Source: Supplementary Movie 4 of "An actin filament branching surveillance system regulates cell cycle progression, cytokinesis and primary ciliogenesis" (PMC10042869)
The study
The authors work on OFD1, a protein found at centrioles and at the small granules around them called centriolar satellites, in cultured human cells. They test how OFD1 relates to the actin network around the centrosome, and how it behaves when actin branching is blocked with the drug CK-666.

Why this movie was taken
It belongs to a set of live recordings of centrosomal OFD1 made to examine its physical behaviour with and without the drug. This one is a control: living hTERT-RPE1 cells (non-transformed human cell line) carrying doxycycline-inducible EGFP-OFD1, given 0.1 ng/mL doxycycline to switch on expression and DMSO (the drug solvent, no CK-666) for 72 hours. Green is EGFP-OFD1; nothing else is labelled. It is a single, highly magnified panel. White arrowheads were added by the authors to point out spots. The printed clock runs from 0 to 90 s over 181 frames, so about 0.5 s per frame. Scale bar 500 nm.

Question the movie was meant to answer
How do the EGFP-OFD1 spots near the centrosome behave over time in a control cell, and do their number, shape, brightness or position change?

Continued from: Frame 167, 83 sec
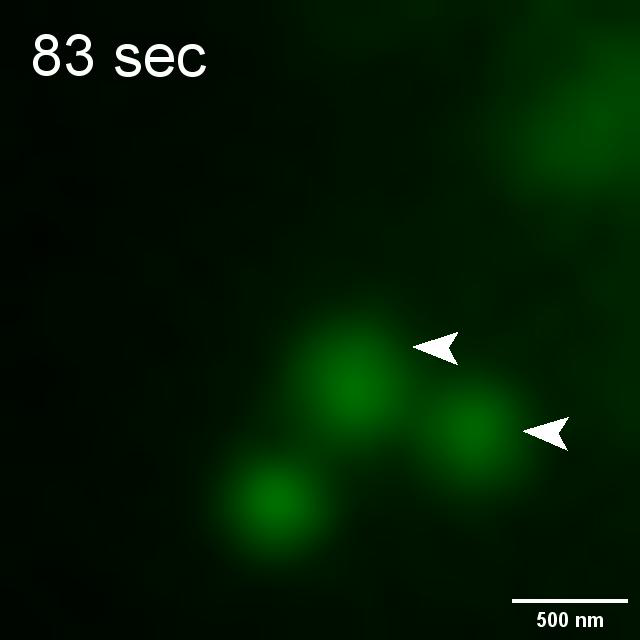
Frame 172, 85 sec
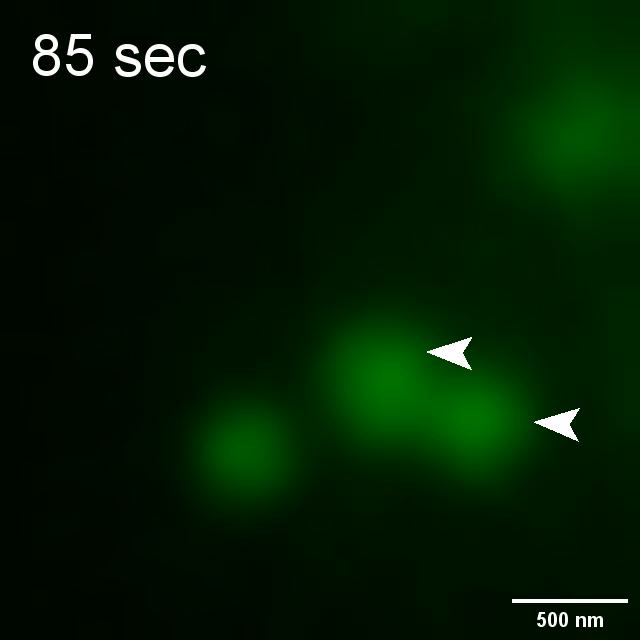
The two OFD1 bodies come back into apparent contact, so their parting at 83 s was brief and reversible. The centres close from about 570 to 480 nm by 84 s, then to roughly 460 nm, and signal again fills most of the gap. Two separate round bodies at this distance would blur together just as much, so the frames show close approach, while true contact, or a link that persisted throughout, can only be guessed. The larger body does most of the moving. The pair stays two-lobed, with no rounding into one body. That favours two units approaching or re-docking, perhaps satellites, over fast liquid coalescence, although 1–2 s is too short to exclude slow fusion of viscous condensates.

The neighbour first comes within about 0.52 µm of the larger body, their blurred edges touching, then withdraws to roughly 0.7 µm without merging. The gap reopens mostly within a second, with both bodies moving, probably by tether slack, diffusion or a brief cytoskeletal push. The neighbour's dimming may reflect defocus, since the pair keeps its brightness.

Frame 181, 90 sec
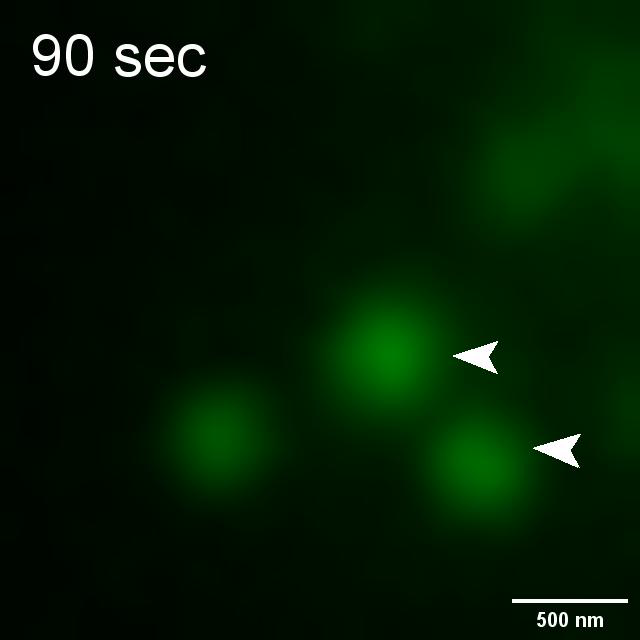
The two OFD1 bodies part again, and this time they end the recording as separate, rounded spots with their clearest gap yet. They stay about 450–480 nm apart until 88 s, then separate to roughly 620 nm within about 1.5 s. The smaller body covers most of the last step, and their axis swings about 25°. Together they hold about as much OFD1 as the single marked spot did at 0 s, with about 60% in the larger body, so the protein is shared between them with little lost or bleached. A flexible link giving way under a short pull or thermal jostling would explain the sudden release. The earlier parting and return favours two satellites docking reversibly or moving close together, though fission of a viscous condensate still fits. With the movie ending here, permanence is unproven.

The neighbour stays round and ends about 0.8 µm from the larger body, still unfused. A farther, blurred OFD1 assembly dims and spreads into two faint patches, perhaps another separation or satellites overlapping out of focus.

With actin branching not inhibited, this control cell's OFD1 assemblies are therefore mobile and repeatedly separate, but no lasting fusion is seen.

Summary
OFD1 acts at centrioles and in centriolar satellites, which supply the centrosome and, in other studies, travel on microtubules and often fuse and divide near the ciliary base (PMC9998092). This control cell, with Arp2/3-driven actin branching not inhibited, begins with two EGFP-OFD1 assemblies about 0.9 µm apart. Both move by a few hundred nanometres and pivot, often reversing, which suggests loose tethering. The dimmer neighbour releases a small body at 20-21 s, after its two lobes swing round; both travel briefly together, and the small body leaves the field by 25 s. The marked assembly pivots from 28 s, lengthens from about 32 s to a 0.75 µm body by 46 s, stalls until about 71 s, and stretches again. It resolves into two bodies by 81-83 s, closes to about 0.46 µm at 84-85 s, and parts again at 88-90 s, ending about 0.62 µm apart. The neighbour approaches by 66 s, and comes closest near 74 s and 83-84 s, but does not visibly fuse. Fission of a viscous condensate and separation of docked satellites both fit.

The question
The movie answers this clearly for the marked assembly's visible behaviour, partly for mechanism. One rounded spot at 0 s becomes an oval by 34 s, a longer bridged body at 71 s, and two rounded spots at 90 s. The neighbour also gives off a faint body at 21 s. Positions change throughout. The marked peak is dimmer at 90 s than at 0 s, but the OFD1 summed over both bodies matches the starting spot, about 60% in the larger one, so the dimming is mainly sharing and spreading. The movie cannot show whether a spot truly divided or held two units from the start, or which spots are centrioles. Nor can it show whether actin matters. The companion recordings only hint at this: in another control cell two joined lobes close up into one round body by about 72 s, while in one CK-666 cell three resolved spots shift but neither merge nor divide over 90 s. More cells are needed.

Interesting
First, the two OFD1 bodies part, close up and part again (81-90 s). The signal between them is what two separate round bodies at each distance would blur into, so no bridge is required, but a thin link cannot be excluded. Reversible docking, or two units that were always distinct, would both fit. I am confident of the sequence, unsure of the cause. Fast 3D super-resolution imaging with PCM1 and centrin markers could distinguish them.

Second, the neighbour comes close to the marked bodies (66-74 s and around 84 s, to about 0.5 µm) without coalescing. These assemblies may be viscous, differ in composition, or never truly touch. Confidence in absent visible fusion is high, in any barrier low. Half-bleach FRAP within a spot and fast z-stacks during encounters would test this.

Third, the assemblies move in short, reversing steps of up to about 0.4 µm in half a second, and the neighbour travels briefly with its released body (23-24 s). Opposing motors, a shared tether or cytoskeletal flow could explain this; confidence is moderate for local movement, low for its source. Tracking with labelled microtubules and actin, then acute nocodazole, dynein inhibition or CK-666, would separate these.

